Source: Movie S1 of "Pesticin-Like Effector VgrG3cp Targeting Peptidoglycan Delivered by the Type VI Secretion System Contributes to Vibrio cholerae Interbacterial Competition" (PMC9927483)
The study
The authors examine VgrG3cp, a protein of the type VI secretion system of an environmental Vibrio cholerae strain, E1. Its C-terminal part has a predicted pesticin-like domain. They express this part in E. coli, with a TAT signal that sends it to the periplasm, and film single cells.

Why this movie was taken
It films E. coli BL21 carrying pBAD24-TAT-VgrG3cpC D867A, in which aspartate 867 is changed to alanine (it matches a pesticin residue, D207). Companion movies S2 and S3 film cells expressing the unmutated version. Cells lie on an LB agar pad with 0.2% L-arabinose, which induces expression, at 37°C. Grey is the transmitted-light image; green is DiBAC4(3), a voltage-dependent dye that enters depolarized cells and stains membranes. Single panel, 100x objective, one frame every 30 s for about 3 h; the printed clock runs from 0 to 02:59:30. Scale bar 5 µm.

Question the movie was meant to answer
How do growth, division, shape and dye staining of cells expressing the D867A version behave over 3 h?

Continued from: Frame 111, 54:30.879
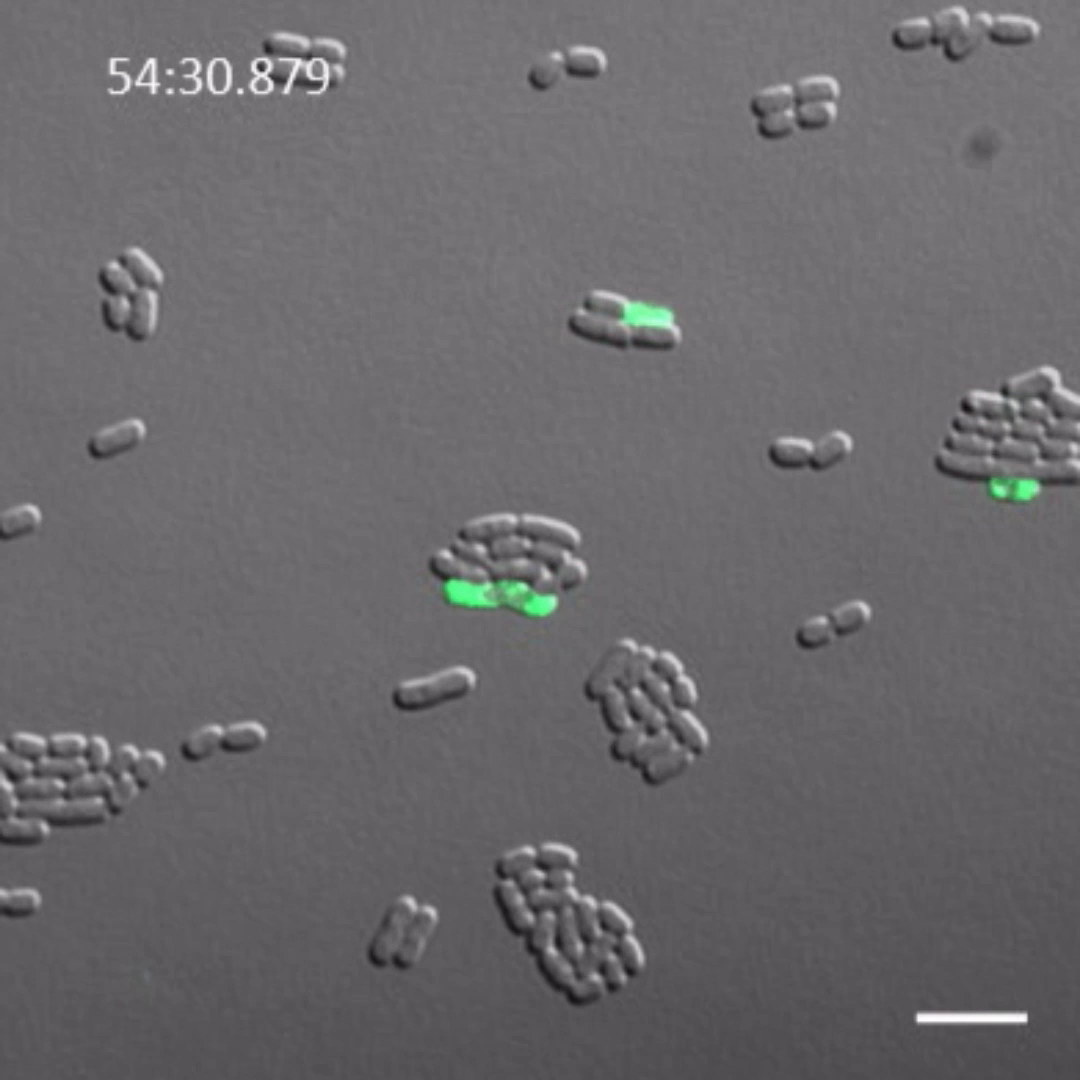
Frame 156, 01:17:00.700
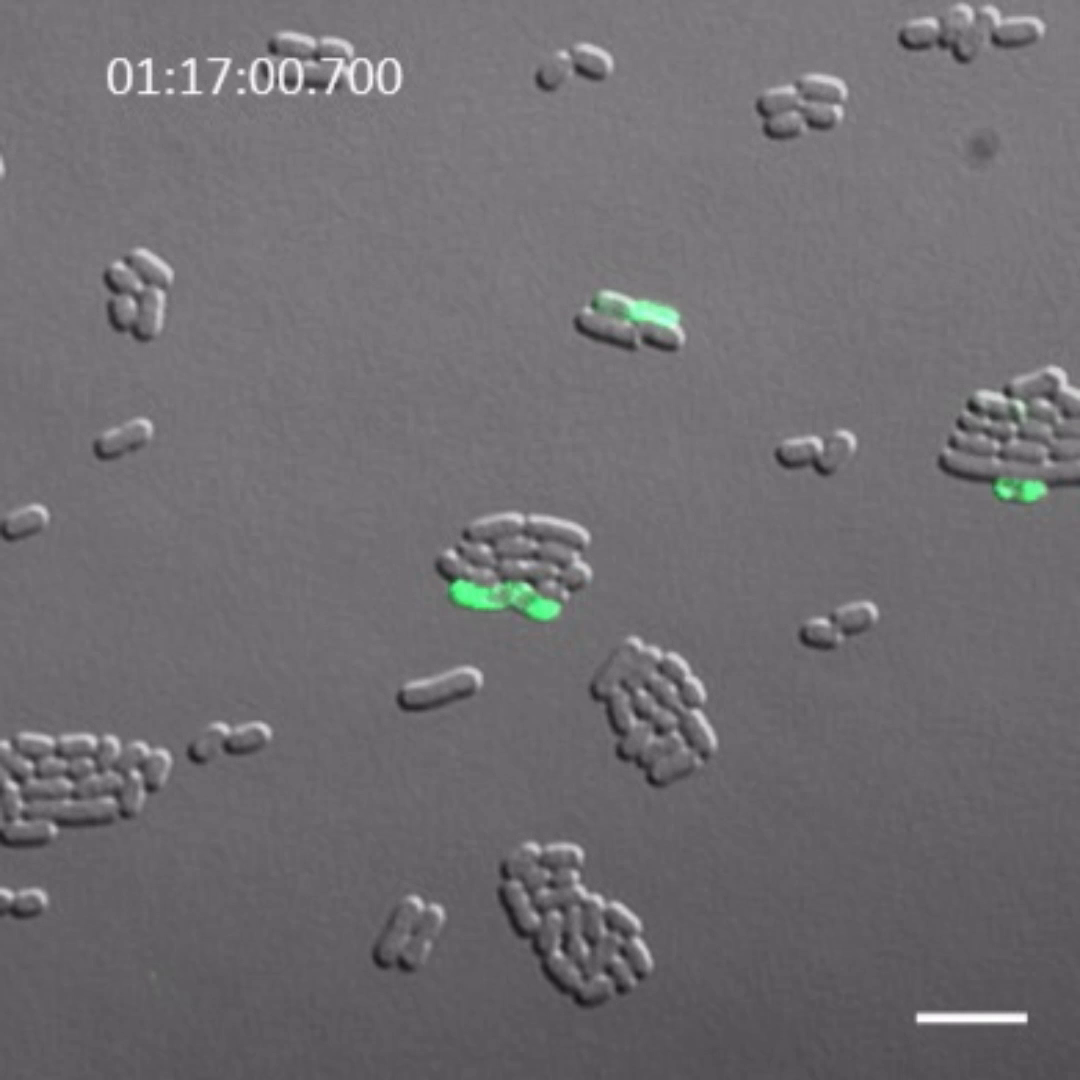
The same two cells that had nearly cleared DiBAC4(3) are taking it up again, so their recovery was temporary or incomplete. The cell joined to the short stained rod re-stains slowly and steadily, visible by about 1:02, with its rim brighter than its interior by 1:17. In the right-hand cluster cell, the end that kept a trace brightens from about 1:02 and a faint outline returns from about 1:14. The slow climb contrasts with the abrupt first entry and suggests a weakened potential that drifts, probably from leaky membranes or poor energy supply. For the first cell, dye spreading from its dead partner remains possible.

Both stay rod-shaped, and no other whole cell stains clearly, so wall failure is not evident.

Septation continues while elongation lags: daughters hinge further apart, one swinging almost upright, and the rod beside the short stained cell has opened a wider gap. Undivided isolated rods lengthen only about 3–5% in 22.5 minutes, against 68–118% for a 20–30 minute doubling, so growth is slowing. A simple pad lag now looks unlikely; expression burden, pad conditions or residual D867A activity remain possible.

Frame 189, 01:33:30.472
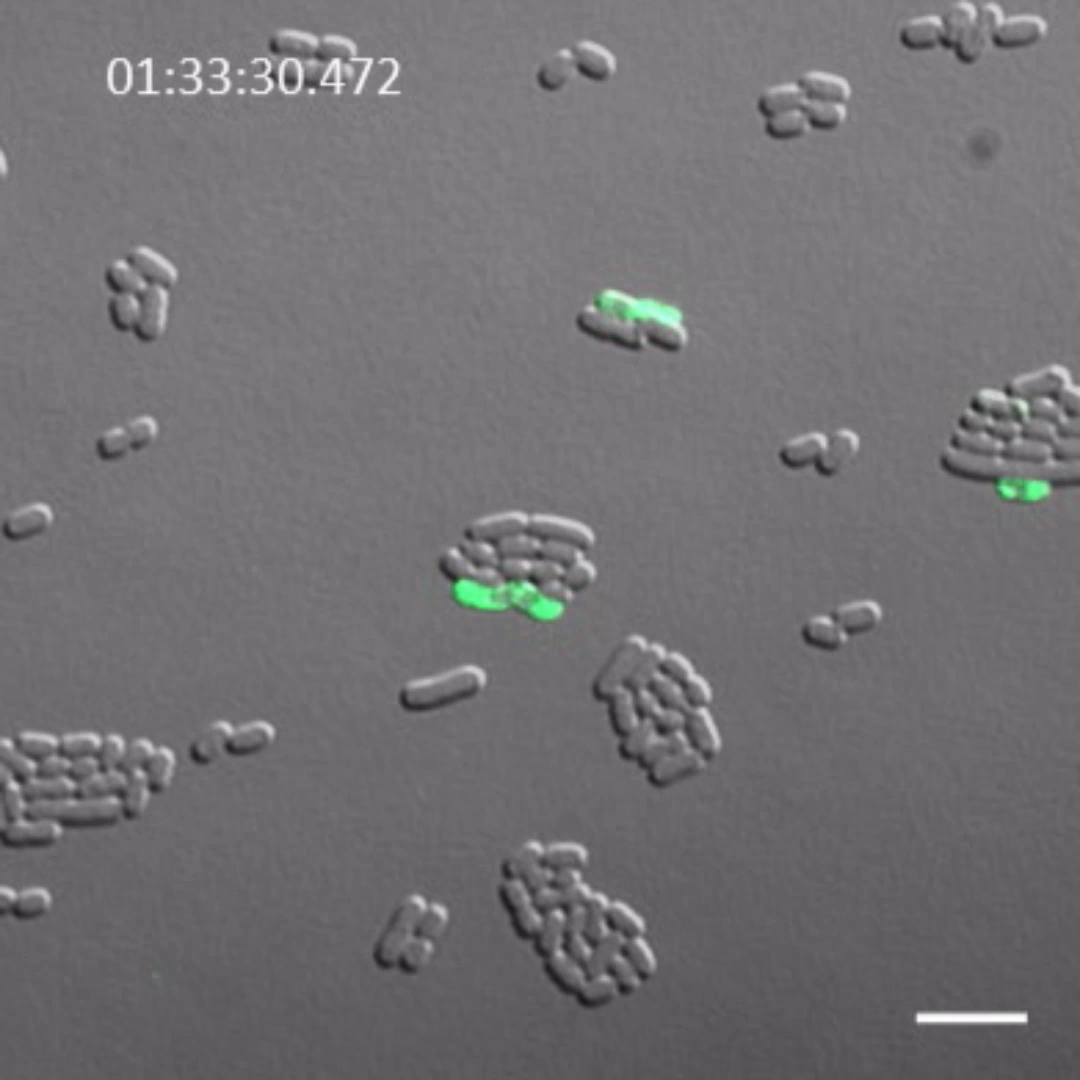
The cells are still dividing while elongation has almost stopped. An isolated rod that was only waisted at 1:17 now has a deep midcell cleft between two short lobes, and one rod of the lower side-by-side pair is pinched more deeply. Yet isolated rods gain only about 0–3% in 16.5 minutes, against 46–77% for a 20–30 minute doubling, and cluster outlines barely change. The septal machinery is therefore probably finishing divisions already under way, with little new side wall, giving shorter daughters. In other work, E. coli makes such reductive divisions as it enters stationary phase (PMC12706056), so nutrient or energy limitation on the pad fits, though expression burden or residual D867A activity could also contribute.

The cell joined to the short stained rod brightens further with DiBAC4(3) at its rim and outer pole, so its potential is probably still falling. The right-hand cluster cell goes the other way: its outline is strongest around 1:22–1:27 and is fading again by 1:33, with its end still the brightest part, so it is probably repolarizing. No other whole cell clearly stains, and none swells or lyses, so depolarization remains rare and walls hold.

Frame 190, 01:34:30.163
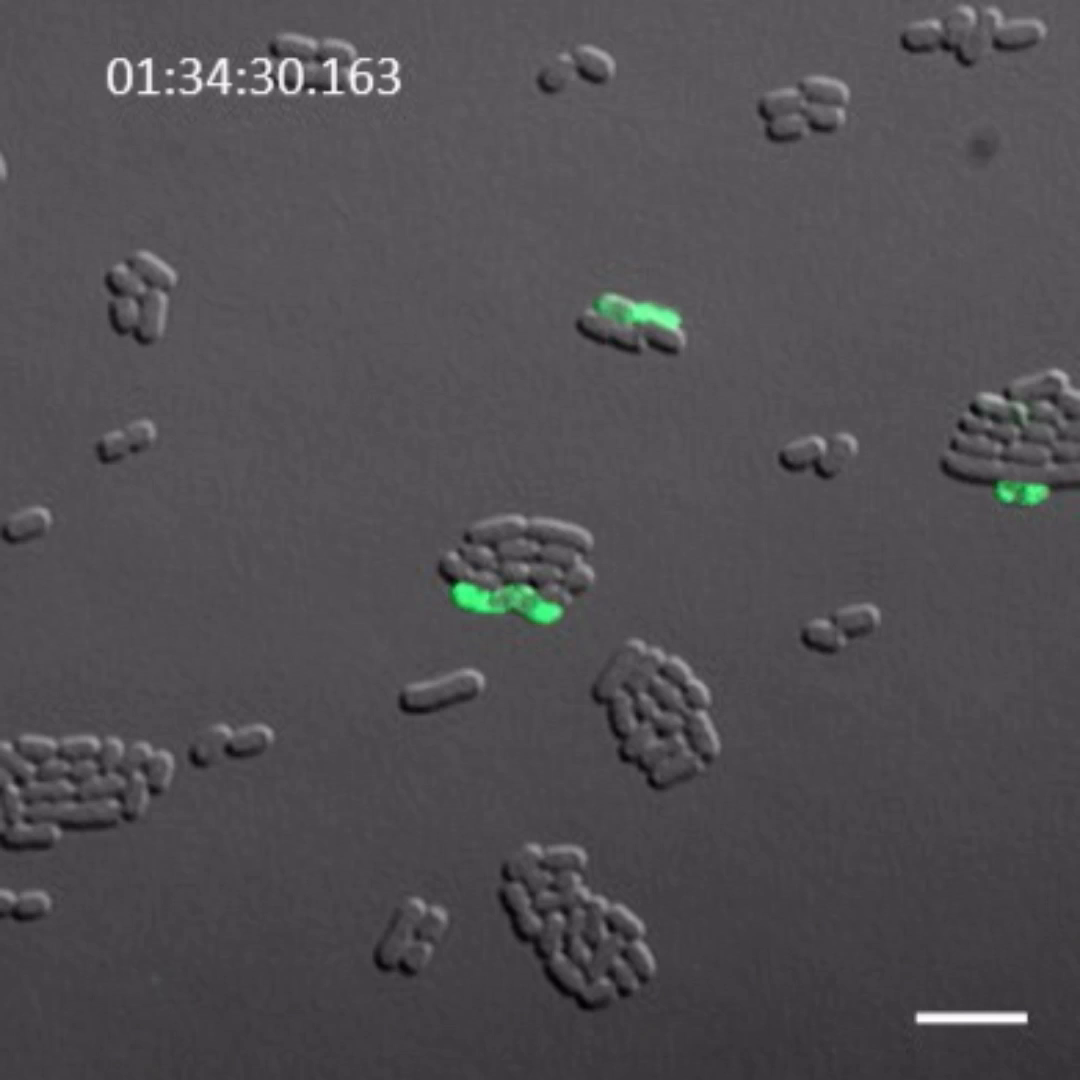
The cells do not visibly change over this minute. Even at a 20–30 minute doubling, a rod would lengthen by only about 2–4%, or roughly 0.05–0.1 µm, so this interval cannot show whether the near-arrest of elongation continues. The clefts between daughters keep the same depth and angle, and no further separation is evident.

The cell joined to the short stained rod still holds DiBAC4(3), mostly at its envelope, so it probably remains partly depolarized. The right-hand cluster cell keeps its stain mainly at one end, with only a weak outline along the rest of its body. The dye looks slightly more prominent in places because the transmitted-light background is darker, so this is not evidence of further depolarization.

No other whole cell newly stains, and none bulges or lyses. Membrane potential and wall integrity are still holding in most cells, whatever is slowing their growth.

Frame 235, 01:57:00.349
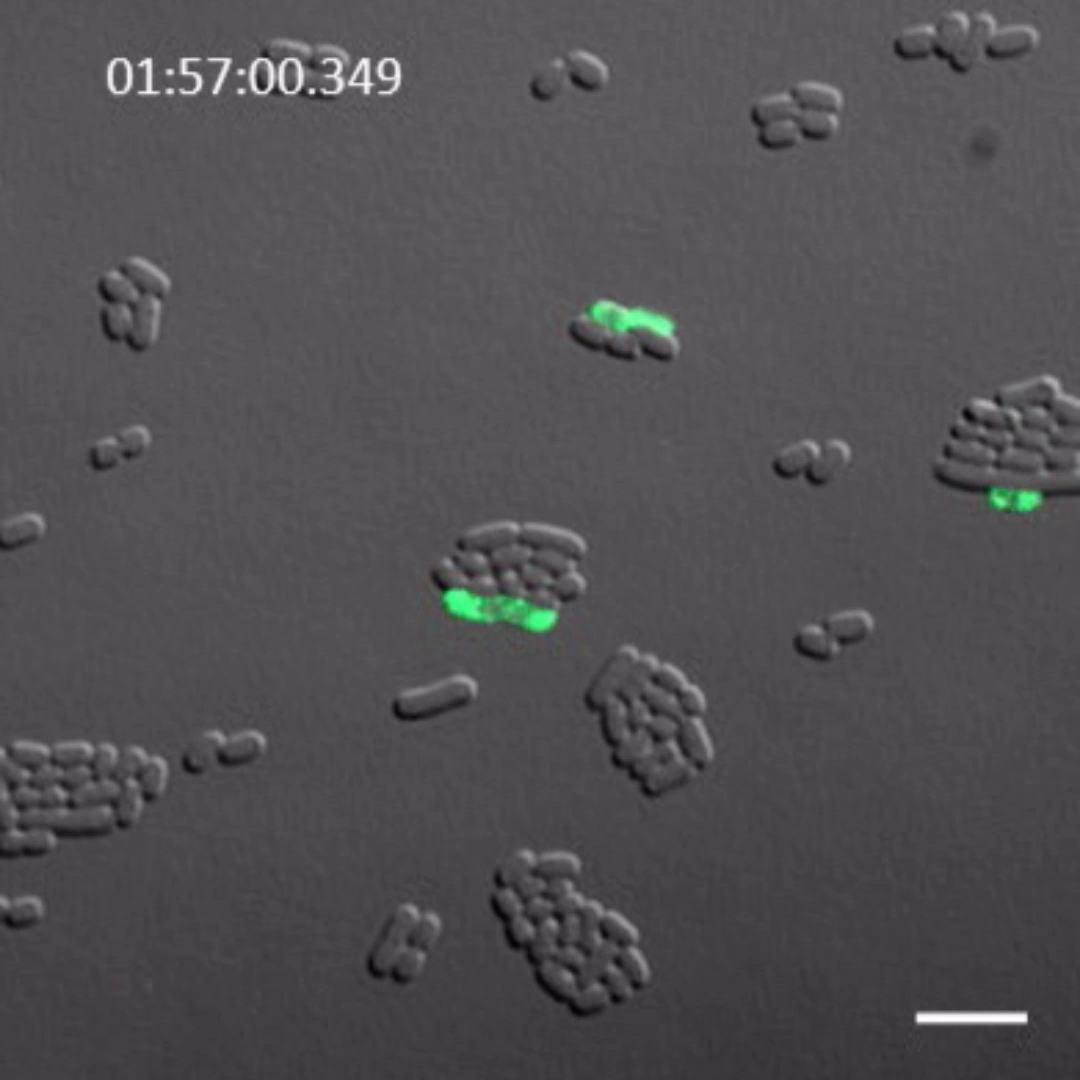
The cells have essentially stopped growing, yet some are still dividing and most remain intact and polarized. Isolated rods and pairs change length by no more than about 3% in 22.5 minutes, against 68–118% for a 20–30 minute doubling, and cluster outlines hold. The isolated daughters keep the same clefts, but inside the clusters several rods still split into short daughters, so septation outlasts side-wall growth. Nutrient or energy limitation on the pad, expression burden or residual D867A activity could each cause the arrest.

The two intermittently stained cells diverge. The right-hand cluster cell loses the rest of its outline by about 1:39, and its brighter end fades more slowly to a trace by 1:57, supporting an unstable but recoverable potential. The cell joined to the short stained rod keeps gaining DiBAC4(3), with more signal in its interior by the end, so its depolarization is probably deepening. Neither bulges nor lyses, and no other cell newly stains: growth arrest here does not require loss of membrane potential or wall failure.

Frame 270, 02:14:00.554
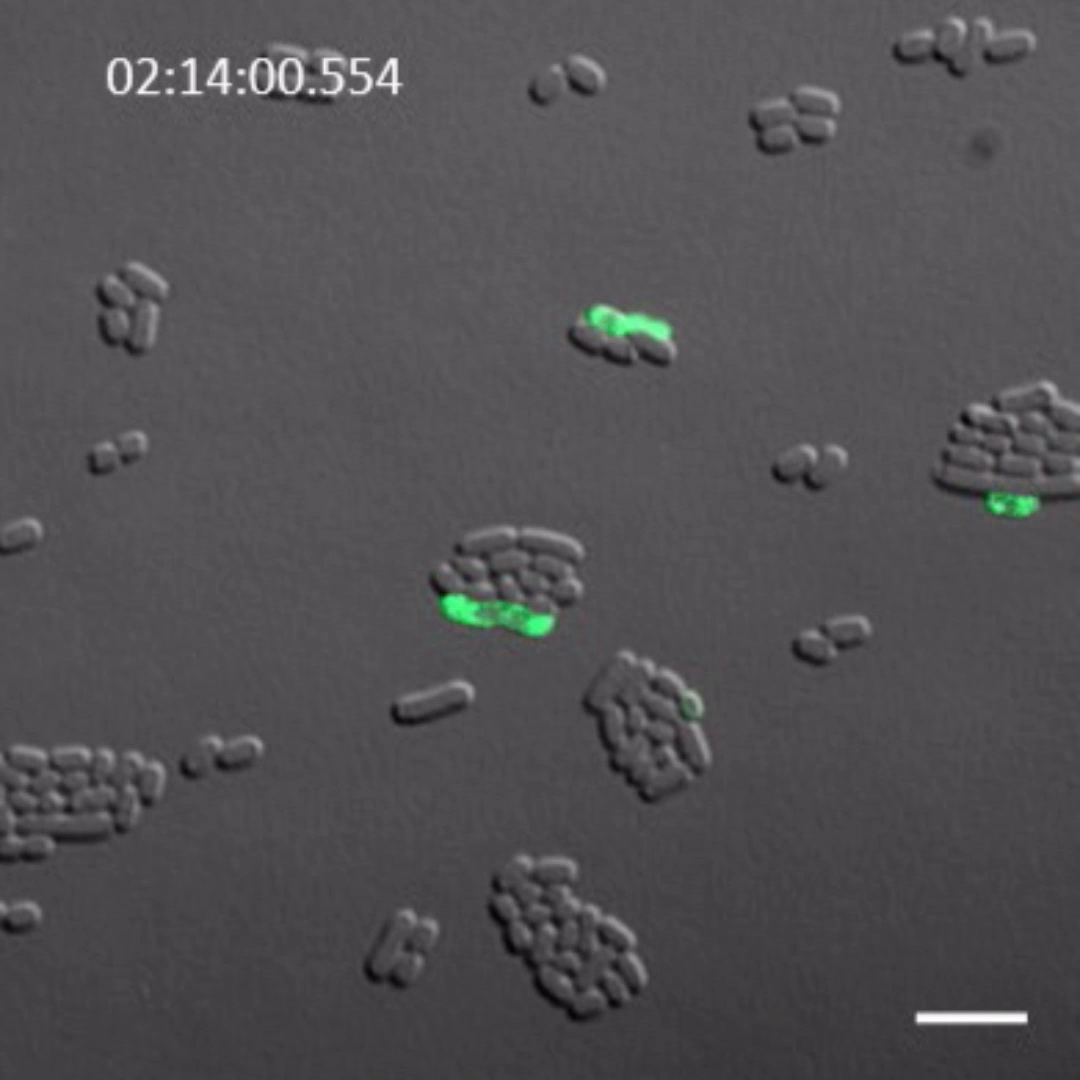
Growth remains arrested, but one more cell is now starting to lose its membrane potential. A short cell on the flank of the compact cluster below the long stained rod excludes DiBAC4(3) until about 2:08, shows a faint outline by 2:11 and has a clearer ring at 2:14. Its rim is brighter than its interior, as in the earlier partial stainers, so dye is probably binding the envelope as the inner membrane depolarizes. It keeps its size and shape, without bulging or lysing. Those earlier cells fluctuated, so this loss could still reverse.

Energy starvation in arrested cells could lower the potential, as could leakage linked to the expressed protein; one cell cannot separate these.

The cell joined to the short stained rod stays stained, with no sign of recovery, while the right-hand cluster cell remains clear. Elsewhere, isolated rods and cluster outlines show no measurable extension over 17 minutes, where a 20–30 minute doubling would add about 48–80%. Most cells still exclude dye and keep intact walls.

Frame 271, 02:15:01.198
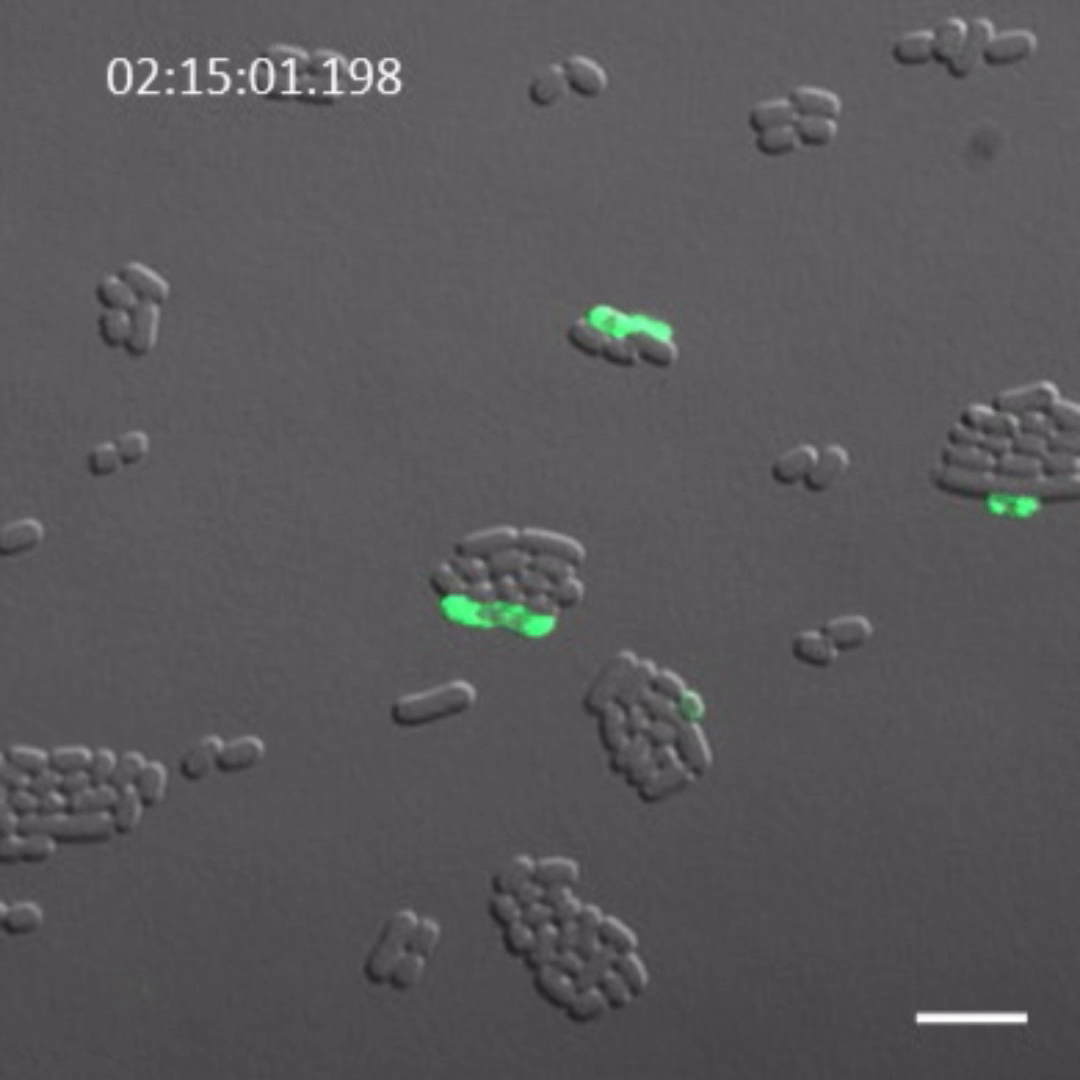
The short cell on the flank of the compact cluster remains partly depolarized, but this minute does not clearly show it losing more potential. DiBAC4(3) marked mainly its rim a minute ago and now also fills its interior faintly. The step is sharp, comes together with a change in focus and transmitted-light brightness, and the cell joined to the short stained rod brightens at the same moment, so much of it is probably imaging. A real gradual gain may lie beneath it, because the flank cell was already brightening. Its signal is still far below that of the fully stained cells, so depolarization may be partial and could still reverse. It has not swollen or lysed.

Its touching neighbours still exclude the dye, so the loss is confined to one cell. The right-hand cluster cell stays essentially clear, and the cell joined to the short stained rod stays stained. One minute is too short to test the growth arrest.

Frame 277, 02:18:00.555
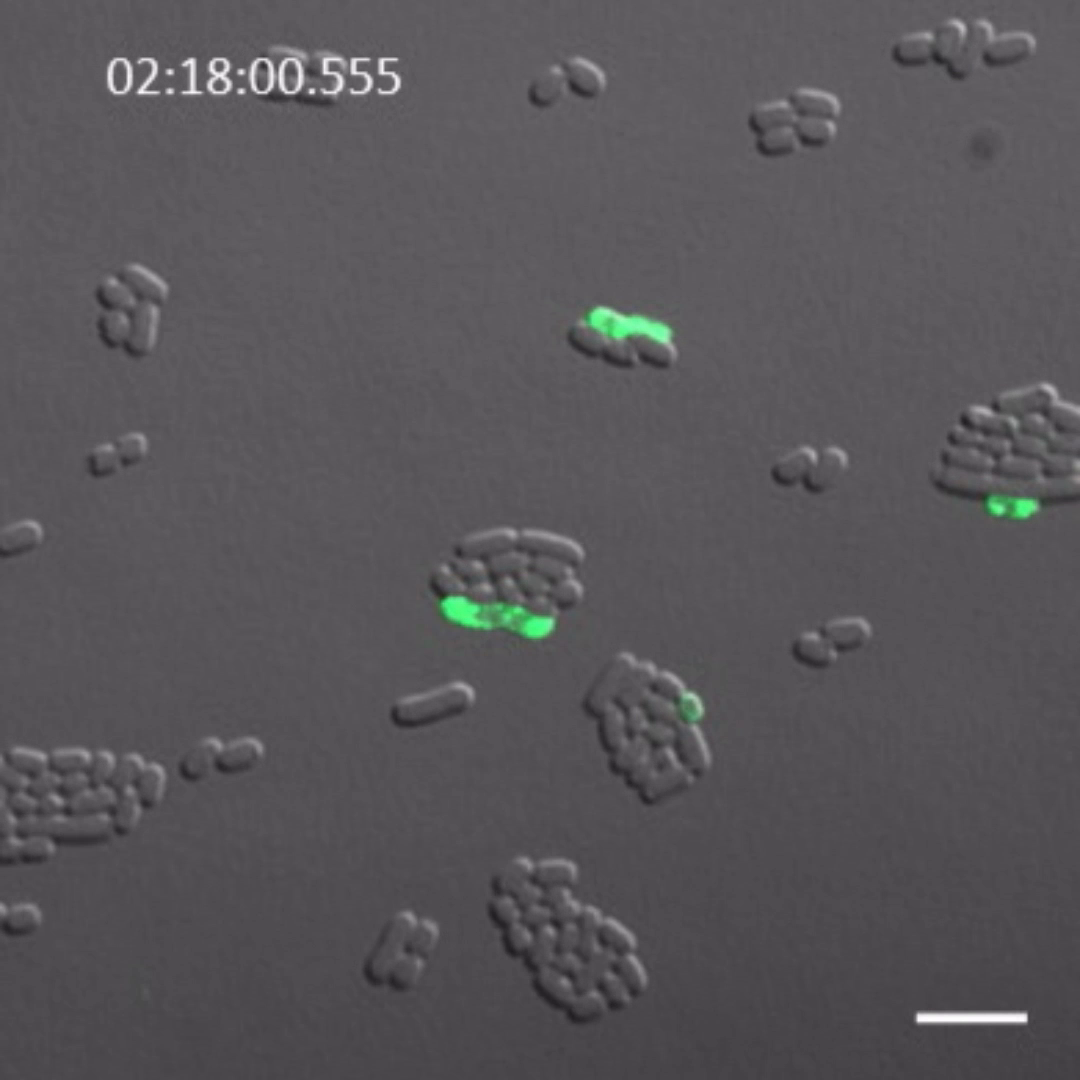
The short cell on the flank of the compact cluster is probably still losing potential, but only slowly: its DiBAC4(3) signal rises by about a third over these three minutes while the long-dead cells stay steady. Dye marks its rim most strongly and its interior faintly, and the balance between them wavers with focus. Some dye is probably bound inside, though far less than in the fully stained cells. The cell neither swells nor lyses, and its touching neighbours still exclude dye, so the defect has not spread.

Growth arrest continues: the isolated rods show no measurable extension, where a 20–30 minute doubling would add about 7–11%, and clefts between daughters do not visibly deepen. Most of these arrested cells still hold their potential and shape, so whatever stopped growth is not causing widespread wall or membrane failure.

